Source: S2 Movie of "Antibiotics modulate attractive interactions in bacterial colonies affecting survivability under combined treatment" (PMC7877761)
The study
The authors let Neisseria gonorrhoeae, round bacteria that pull on each other with retractable type 4 pili, assemble into spherical colonies in flow chambers, expose them to antibiotics, and use single-cell imaging and tracking to study colony structure, cell movement and survival.

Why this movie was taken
It is the treated example for the tracking of single cells inside colonies; S1 Movie is the untreated counterpart. Wild-type background (wt*) bacteria assembled for 1 h and then received azithromycin, a protein synthesis inhibitor, at 100x the minimal inhibitory concentration for 5 h before filming. One panel shows a single spinning-disc confocal plane. Bright spots are bacteria, stained with the nucleic acid dye Syto 9 (stain taken from the matching figure legend). Purple circles are positions found by the tracking software; a circle that disappears briefly means the software lost that cell. Interval 0.03 s per the caption (Methods give 50 Hz); no clock is printed. Scale bar 10 µm per the caption.

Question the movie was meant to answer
How do individual bacteria move within a colony after azithromycin treatment, and does this depend on position in the colony?

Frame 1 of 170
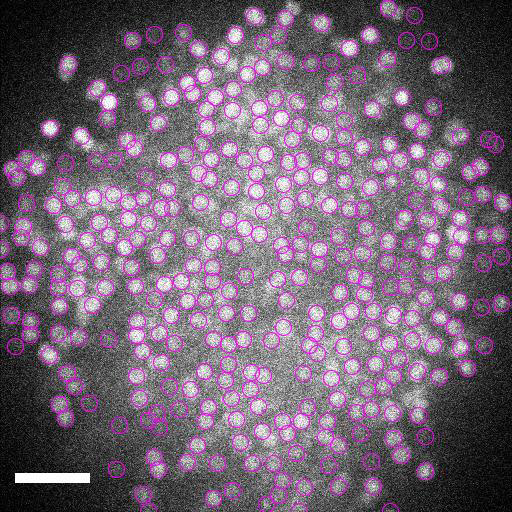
This is a living aggregate of *Neisseria gonorrhoeae*, held together by the bacteria themselves. Each coccus extends type 4 pili that bind the pili of its neighbours. In untreated colonies, motor-driven retraction pulls cells together, and bonds that repeatedly break and re-form let cells jiggle and exchange neighbours, so the colony behaves like a viscous liquid and rounds up. Cells near the surface have fewer partners and are generally freer to move than those inside.

Azithromycin binds the ribosome and blocks the exit of growing proteins. After 5 h, pilins and motors can hardly be replaced, but existing pili could still retract while ATP lasts. The tracks will test how much movement remains, and where.

The colony is still a cohesive, roughly round aggregate, with hundreds of separate cells in this optical slice, so treatment has not dissolved it. Its interior is well populated, while its rim is looser, with single cells and touching pairs, some probably diplococci that have not separated. Cells differ in Syto 9 brightness, but depth relative to the focal plane could explain much of this, and the dye alone does not distinguish living from dead cells. One frame cannot show whether pili are still pulling.

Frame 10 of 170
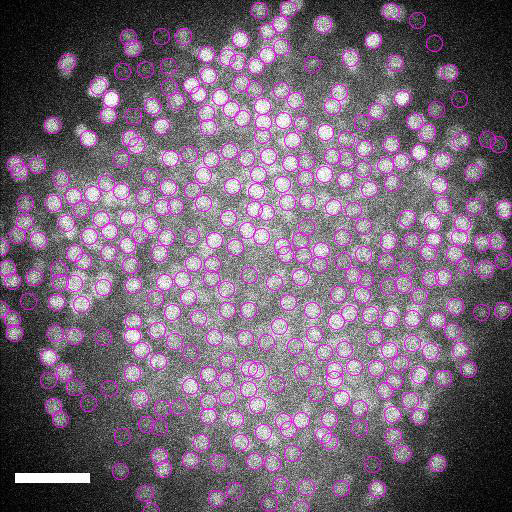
The azithromycin-treated colony is already turning slightly as a linked body, over roughly a quarter of a second. Many upper cells shift sideways together by about 0.5–0.9 µm, left-rim cells rise about 0.4 µm and right-rim cells drop about 0.4 µm, a small clockwise turn that suggests bonds transmit movement. Many interior cocci shift only a few tenths of a micrometre, well under one cell diameter, and keep the same recognisable neighbours, as if held by pilus bonds and crowding; a turn also moves cells near its centre least.

Rim cells vary more. One isolated coccus at the edge appears displaced by almost 2 µm, while others barely move. A touching pair swaps which member is in focus, so it probably tilted or shifted through the optical plane while remaining joined. Fewer bonds could explain this freedom.

Thermal motion of tethered cells, pilus retraction and flow past the colony could all contribute; this short interval cannot separate them. Cells missing from the tracks have not necessarily detached.

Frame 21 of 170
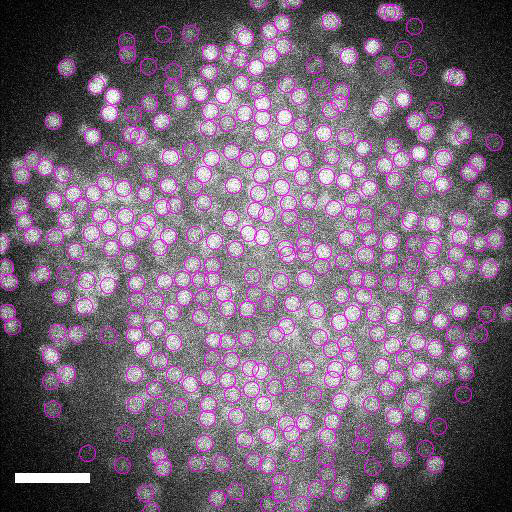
The treated colony keeps fluctuating without flowing: over about another third of a second, most cells stay with the same neighbours. Near the centre, many cocci end within 0.1–0.4 µm of where they started, whereas several neighbouring cells in the lower half shift together by roughly 0.4–0.8 µm. Such shared displacement is what pilus-linked cells would produce when force passes through their bonds, although slight drift or rotation of the colony could contribute.

Position at the rim does not alone set mobility. Two outer cocci move about 1 µm, and a small edge cluster changes its apparent arrangement, perhaps as cells tilt through the optical plane. Yet a bright chain of three cells nearby keeps its geometry, shifting by only about 0.3–0.4 µm. The number and tightness of each cell's pilus bonds probably matter as well.

No cell visibly pulls free of the colony. The motion alone still cannot distinguish active pilus retraction from thermal jiggling on existing tethers.

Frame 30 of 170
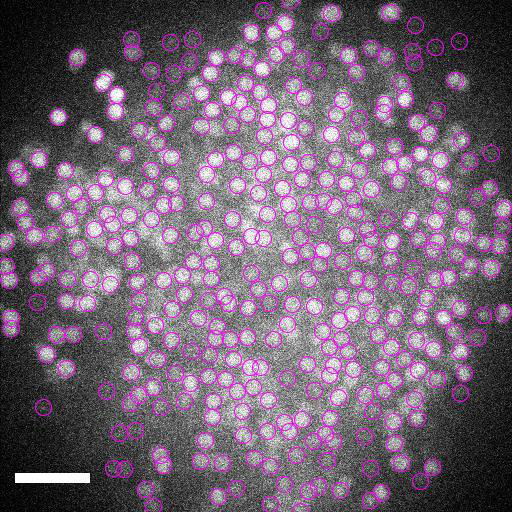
The treated colony is deforming slightly as a linked network: its cells shift in groups, with few clear changes of partners. Over about a quarter of a second, many cocci in the upper interior move the same way by roughly 0.5–1 µm, several near the lower-left edge shift the opposite way by about 0.6–1 µm, and central cells mostly move less. Uniform drift cannot produce opposite shifts, so partial rotation or shear of pilus-linked regions is more likely.

At the upper-left rim, an outer coccus moves about 1.8 µm, edging along over successive frames, while closer-packed cells beside it move 0.4–1 µm. A touching pair tilts yet stays together. Such persistence could come from pilus retraction or from a loosely tethered cell swinging. A bright upper-rim cell also dims sharply, probably by leaving the focal plane.

Rim cells still include the largest movers, but several on the opposite side barely shift, so local bonding probably matters as well as position.

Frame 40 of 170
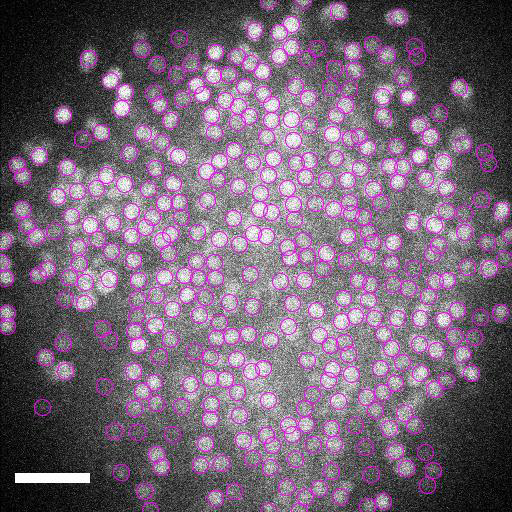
The treated colony keeps turning slightly as a linked body over about 0.3 s, in the same clockwise sense as at the start of the film. Most upper cells shift sideways by roughly 0.4–1.2 µm, left-rim cells rise about 0.3–0.5 µm and several right-side cells move down. The lower rim moves outward by about 0.4–0.9 µm, so the section also spreads a little, and the turn is combined with shear or drift. Unbalanced pilus pulling could drive it, but so could fluid flow acting on the whole colony.

The core takes part: most central cocci shift 0.3–0.6 µm, largely in the direction of the upper cells. Part of the rim motion is therefore shared, not individual freedom. At the upper-left rim, the three-cell chain moves about 1 µm with its spacing preserved, consistent with tight bonding. The outer coccus beside it moves about 1.5 µm, only modestly farther than its neighbours.

Inside the left half, some cells fade while others come into focus, probably through movement in depth. Most recognisable neighbours stay together, so local structure persists.

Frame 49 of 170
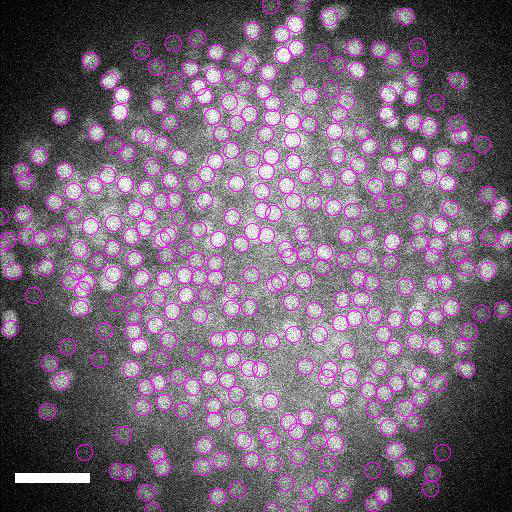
The treated colony's apparent turning does not persist. Over about 0.3 s, many left-rim cells move down by roughly 0.3–1 µm and several upper-right cells move up by about 0.4–0.5 µm, opposite to their last shifts, and many lower and lower-left rim cells move back inward or sideways by about 0.3–0.5 µm, while the centre moves less. The earlier turn now looks more like a passing wobble or deformation than steady rotation, as expected if elastic pilus tethers are pulled and relax, although changing flow could also contribute.

Near the upper-right rim, a touching pair swings by about 25–30° while keeping its spacing. It is probably a diplococcus or tightly bonded pair pivoting around its remaining contacts. Uneven pilus pulling or thermal swinging would both fit.

At the upper-left rim, the three-cell chain flexes slightly but stays linked, and the outer cocci beside it shift only about 0.4 µm, so the earlier run there has paused. Rim mobility is intermittent, whereas most interior cells keep their neighbours.

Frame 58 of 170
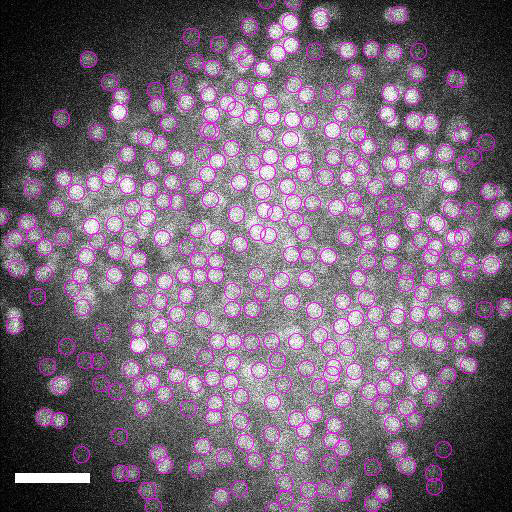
The treated colony turns again as a linked body, with a twist opposite in sense to the one two notes ago. Over about 0.3 s, upper-rim cells shift sideways by roughly 0.7–1.1 µm, several left-rim cells move down by up to 1 µm, some lower cells shift opposite to the top by 0.5–1 µm, and some right-rim cells rise about 0.5 µm, while many central cells barely move. Together with the preceding reversal, this fits back-and-forth twisting around a tethered centre. Uneven pilus pulling or changing flow could drive it, so larger rim displacement is not by itself evidence of looser bonding.

The upper-left rim also tips in depth: two members of the three-cell chain and several nearby cocci dim progressively while holding their positions, so they are probably leaving focus together. At the lower-left rim, a single coccus becomes a pair, far too quickly for division; its partner probably rotated into view.

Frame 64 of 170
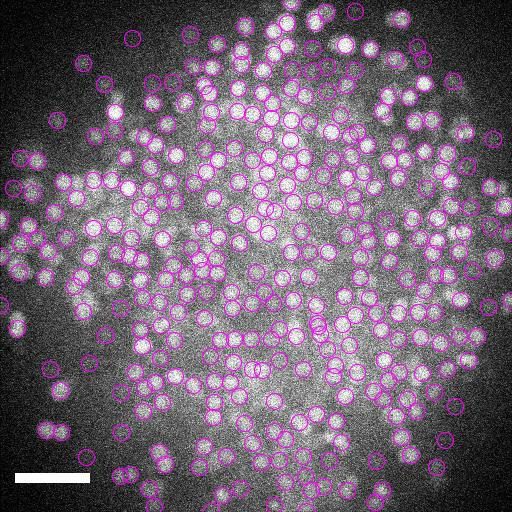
The treated colony keeps twisting in the same sense for roughly another 0.2 s, strongest at its lower right. Many left-rim cells move down by about 0.5–0.8 µm, while a broad group at the lower right rises by roughly 0.7–1.5 µm and largely keeps its neighbours. Upper cells move less than before and many central cells hardly shift, so the pilus-linked network deforms unevenly and does not turn as a rigid ball.

Two rim movements exceed the shared motion. A touching pair at the lower left slides down about 1.7 µm; its members stay together as their distance from the nearest bright coccus grows by about 1 µm. At the upper right, a single coccus brightens and moves about 1.6 µm inward, closing on an inner neighbour that barely moves. Pilus retraction could pull it in, but swinging on a loose tether fits too. Some rim circles enclose no distinct bacterium, so tracks there may overstate mobility.

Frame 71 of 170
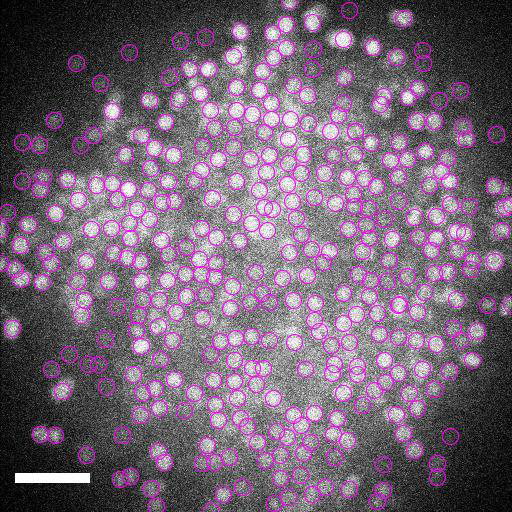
The twist of the treated colony weakens, and motion over about 0.2 s becomes local. At the lower right, the outer rim cells still rise by about 0.4–0.8 µm while some cells just inside slip back by about 0.4–0.8 µm, so the earlier group no longer moves as one. Most central cells shift only 0.1–0.4 µm and keep their neighbours.

At the upper-right rim, the coccus that had been moving inward reaches its inner neighbour: the gap between their centres closes from about 2.7 to 1.8 µm, roughly contact. A shared tether shortening or recoiling would do this, though the fast approach argues against one simple retraction.

The outer left shoulder shears against the rim next to it. One coccus moves up steadily by about 2 µm while dimming, and a small cluster below it shifts inward by over 1 µm, resolving into two cells, so it tilted into focus and did not divide. Cells farther down the left rim instead shift down or outward by 0.5–0.9 µm. Opposite motion over such short distances fits loose tethers better than whole-colony rotation or flow.

The lower-left pair moves outward by almost 1 µm, still joined.

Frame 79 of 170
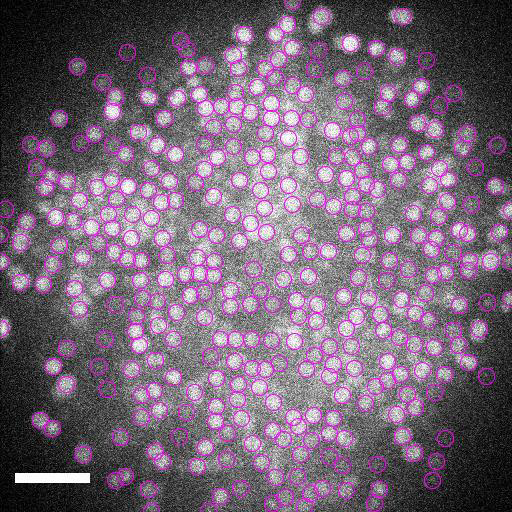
The twist of the treated colony reverses weakly. Over about 0.25 s, many lower-rim cells move left by about 0.3–0.6 µm, a few upper-rim cells move right by about 0.4–0.8 µm, and a few upper-right cells drop about 1 µm, while most upper-rim cells hardly shift. Central cocci mostly stay within about 0.3–0.4 µm among the same neighbours.

The lower-left pair rises about 1–1.8 µm and pivots roughly 30° without separating. Turning back after its outward slide favours swinging on remaining tethers over one sustained pull, although changing pilus pulls or flow could also redirect it. The isolated coccus on the lower left rim moves outward about 1 µm, then slows.

Several left-rim cells brighten nearly in place, including a chain member that had faded, so these cells probably tilted out of focus and are now returning. Near the lower left, a faintly marked position gradually becomes a bright coccus, so at least some dim tracks followed real, defocused bacteria.

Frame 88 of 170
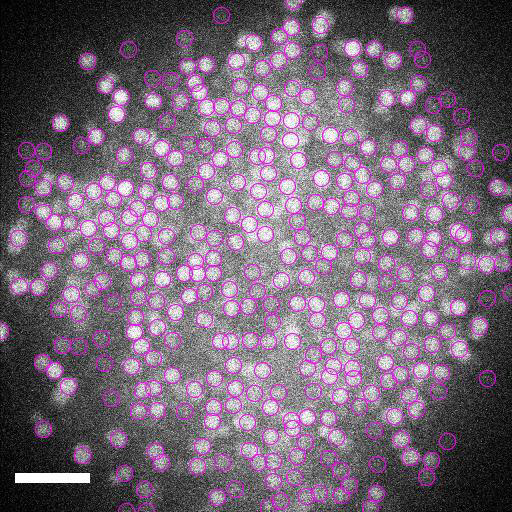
The treated colony distorts unevenly in this interval of roughly 0.25–0.3 s and shows no clear twist, so the weak reversal has not developed into rotation. The left flank and the lower rim both shift left and down, by about 0.4–0.8 µm, largely with their neighbours, whereas the upper-left shoulder moves the other way sideways, toward the colony's interior, by about 0.5–0.8 µm. Part of this is a small shift of the whole section, which drift or flow could cause, and part is shear within it. Central cocci mostly stay within about 0.4 µm, held among the same neighbours by bonds and crowding.

The outermost upper-left coccus moves about 1.6 µm, yet stays about 4 µm from the nearest chain cell, so it swings around that cell and does not escape. Long pili could tether it at that distance, though unseen cells above or below could also link them.

The faded chain member is bright again, completing the three-cell group. The lower-left pair shifts outward about 1 µm and one member dims; a single coccus above it becomes a pair. Such rapid exchanges fit tilting through focus, not detachment or division, and repeated reversals favour retained tethers. They still do not establish active retraction.

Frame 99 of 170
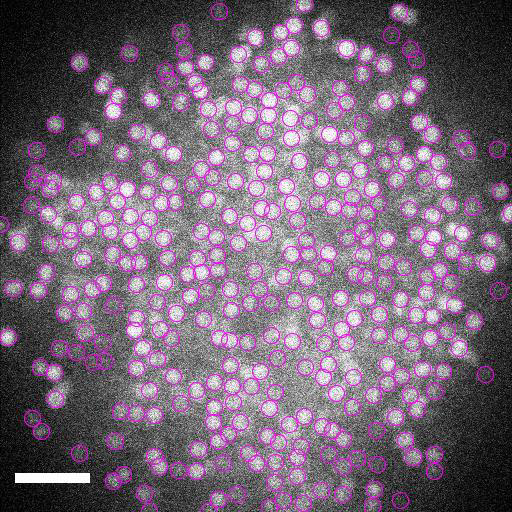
The treated colony resumes a weak, uneven twist over about 0.2–0.3 s, in the same sense as the stronger one around frames 58–64. Several upper-right cells shift left by about 0.6–1.3 µm, some left-rim cells move down by about 0.7–0.9 µm, and a few lower-right cells move outward and up by about 1 µm. One coccus at the very top goes the opposite way, and central cells shift by a median of about 0.3–0.4 µm, so the motion is local deformation around a less mobile core.

The lower-left rim rocks in depth. Its touching pair first shows one sharp member, then both, then only the other, while the two remain joined. This supports tilting on retained tethers and shows that the earlier dimming was not loss. Below it, two outer cocci fade almost in place, probably defocusing. Farther inside, a dim cell appears early and persists, too fast for division.

Nothing visibly detaches. Uneven pilus pulling, thermal motion or flow could drive this rocking.

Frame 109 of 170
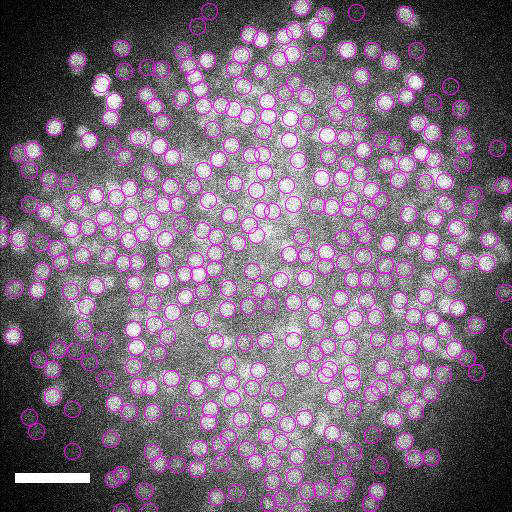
The weak twist of the treated colony does not build. Over about 0.2–0.3 s, motion partly reverses: two upper-right rim cells move back right by about 0.8–1 µm, right-side cells drop by about 0.2–0.3 µm, and many lower-left cells shift left by about 0.3–0.8 µm. Most central cocci stay within about 0.3–0.4 µm among the same neighbours. Repeated reversal could come from an elastic pilus network, from fluctuating flow or from thermal motion.

The upper-left shoulder moves left and down, and it flexes. Two members of the three-cell chain move down by about 1 µm while the third shifts less, so their link stretches or tilts without breaking. A coccus just inward becomes a resolved pair after a blurred partner first appears beside it, which shows rotation into focus, not division. Farther down the rim, a faint coccus brightens steadily almost in place, probably also rising into the plane.

Rim cells thus move in depth as well as sideways, so planar tracks probably miss part of their mobility. Thermal tilting and uneven pilus pulling remain indistinguishable.

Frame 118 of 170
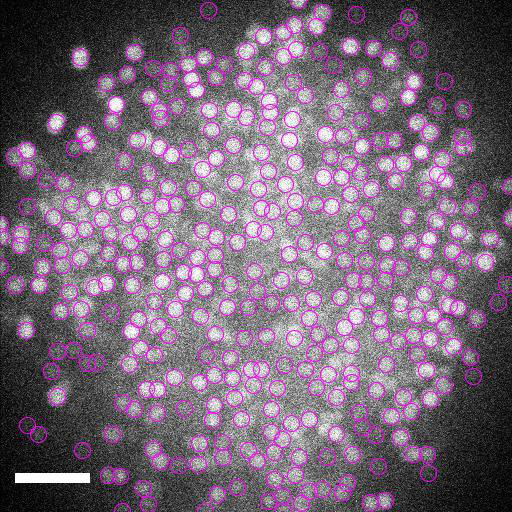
The treated colony relaxes inward at its lower left, where several cells shift back right by about 0.4–1 µm and reverse the previous note's displacement. Most central cocci stay within about 0.3–0.4 µm, so the caged core persists.

The isolated left-rim coccus moves steadily inward by almost 2 µm. At the stated frame rates, this is about 7–10 µm/s, above the 1–2 µm/s known for gonococcal pilus retraction. Recoil of a stretched tether, swinging or local flow therefore fits better. The same reasoning weakens my earlier suggestion that direct retraction produced similarly fast rim jumps, though slower pulling may still contribute.

At the lower-right rim, one member of a touching pair swings roughly 50° around its nearly stationary partner, so that contact works as a hinge. The top member of the three-cell chain dims while shifting about 0.7 µm, an upper-right rim cell fades, and blurred partners on the left resolve beside their neighbours. These probably tilt through focus; none shows detachment or division.

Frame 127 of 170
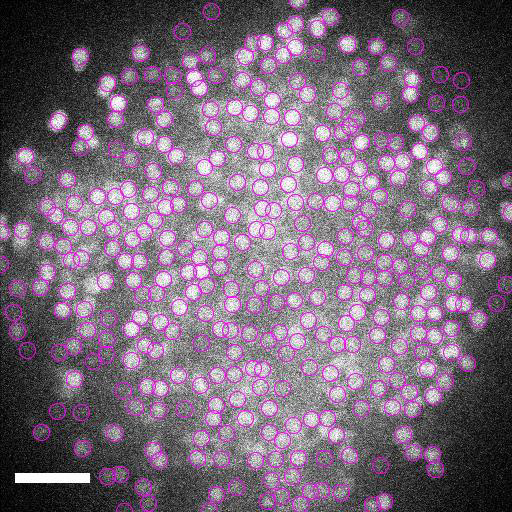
The treated colony's left side and its core shift together over about 0.2–0.3 s. Many left-flank and interior cocci, including most central ones, move right and slightly up by roughly 0.4–0.8 µm and largely keep their neighbours, while the lowest rim hardly moves and the upper right moves mainly upward. The core is therefore not a fixed centre: it travels as a group while the surrounding network is sheared or slightly compressed. Flow, drift or an unbalanced pull could drive this shared movement.

The isolated left-rim coccus continues inward briefly, then reverses by about 1.7 µm while dimming. This return supports tethered swinging or local flow over sustained retraction.

At the lower left, the tracked position jumps inward by about 3 µm, but part of this reflects a focus exchange: the sharp coccus blurs as its inner partner sharpens. The pair itself probably tilts and shifts inward without separating, so similar exchanges may have inflated some earlier rim displacements. A blurred interior coccus likewise loses its circle yet remains visible, so it has not detached. Planar tracks therefore mix true rim mobility with tilting in depth.

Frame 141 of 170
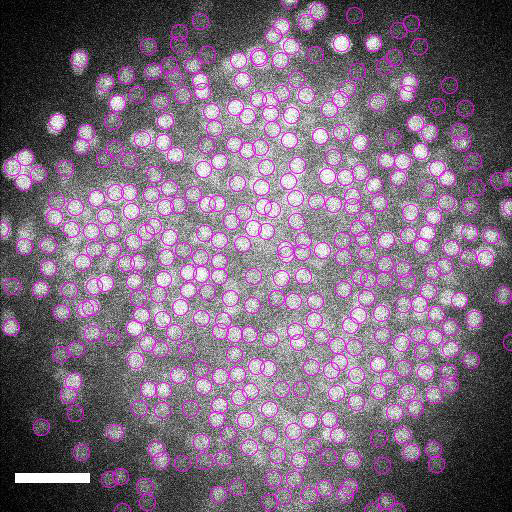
A small cluster on the left rim of the treated colony tips into the focal plane over roughly 0.15–0.3 s, so what looked like a bright coccus with one faint neighbour proves to be a tight group of four. The bright cell hardly moves, a lower cell sharpens abruptly beside it, and an outer cell resolves gradually from blur. Division takes tens of minutes or more in gonococci, so these cells were already there, probably pivoting as a pilus-linked clump, although a clump swinging in from another depth is possible. Farther down the rim, the blurred lower member of a pair also resolves.

The upper rim shifts left by about 0.5–1.7 µm with its neighbour pattern largely kept, while some lower cells shift right by only about 0.4 µm. The core is less still than in many earlier intervals: about half of the central cocci move more than 0.4 µm, a quarter more than 0.65 µm, and a short column left of the centre drops by about 0.8 µm. Thus bonds and crowding limit core motion but do not freeze it, as the periphery twists weakly and tilts. Thermal motion, flow or residual pilus pulling could each contribute.

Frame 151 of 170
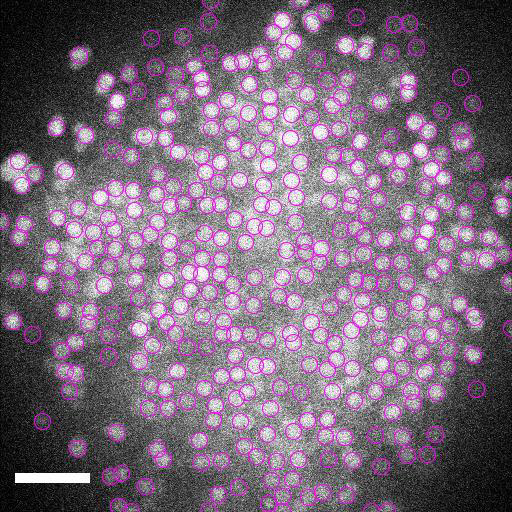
The rim of the treated colony keeps tilting and flexing around a core whose cocci mostly stay within about 0.3 µm. The left-rim group of four remains together: one member blurs early but stays visible, and another shifts about 1 µm, so the clump rocks as a linked unit. Inward of it, a dim coccus sharpens progressively almost in place, while one member of a nearby pair higher on the rim fades. At the lower left, a blurred coccus resolves beside a known pair. These are probably focus exchanges, not division or loss.

At the upper-right rim, two bright cocci converge, narrowing their gap from about 4.2 to 2.6 µm before a blurred partner appears beside one of them. Their approach fits a shared tether, but is probably too fast for retraction alone; elastic recoil or tilting could contribute.

Left-flank cells shift inward by about 0.4–0.6 µm and several right-rim cells by 0.4–0.9 µm, largely with their neighbours. Opposite shifts fit slight deformation better than drift.

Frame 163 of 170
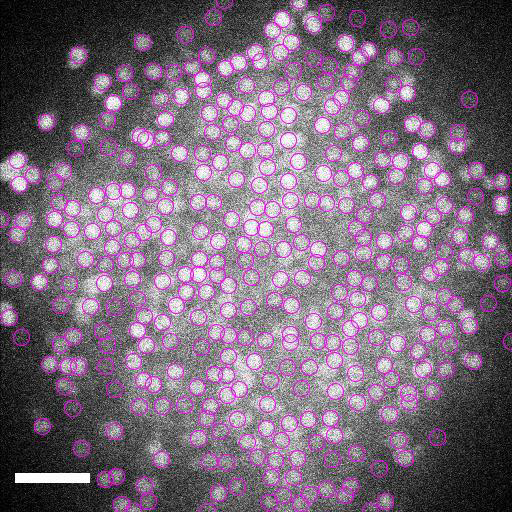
The treated colony shifts toward its left side over roughly 0.25–0.35 s, reversing the previous inward shift of the left flank. Many left-flank and lower-left cells move out by about 0.3–1 µm, largely with their neighbours, and the core goes with them: most central cocci shift left by about 0.4–0.6 µm, and some cells just below the centre by a micrometre or more. Several cells on the lower right rim move inward. So widely shared a direction points to drift, flow or a sway of the whole colony, but upper and right-side cells move less, so the pilus-linked network must also shear.

The isolated coccus above the left-rim group of four pauses, then swings outward about 1.4 µm, mostly late and too fast for pilus retraction alone. The nearby group of four shifts only about 0.3 µm with its geometry kept, so close bonding restrains cells even at the edge.

Tilting continues: the blurred partner at the upper-right rim resolves, confirming that it was already there. A left-flank coccus dims beside a faint neighbour, one member of a lower-left pair blurs but stays visible, and nothing clearly detaches.

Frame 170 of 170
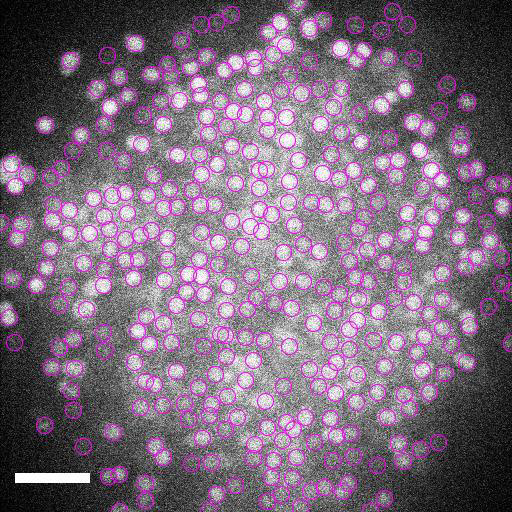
The treated colony ends the movie still linked and fluctuating, sheared more than turned. Over about 0.14–0.2 s, upper-rim cells shift left and down by roughly 0.5–1 µm and left-flank cells move the same way by about 0.4–0.8 µm, while the lower half hardly moves, except that a few lower-left cells go right by about 0.5 µm. Most central cocci stay within about 0.4 µm. The larger rim shifts are again too fast for pilus retraction alone, so elastic recoil, thermal motion or flow probably contributes.

The left-rim group of four slides outward by 0.6–1.1 µm without scattering. Blurred partners beside lower-left and right-rim cocci resolve, probably by tilting into focus.

After 5 h of azithromycin, then, the cells still hold together, but the core is not locked in place. Its cells wandered about 1 µm from their starting points by mid-film, partly as a group, and end about 0.6–0.7 µm away; rim cells roam farther, and unevenly. Nothing clearly detaches over these few seconds. Whether the drug changed this mobility requires the untreated tracks, and motion alone does not show which cells are alive.

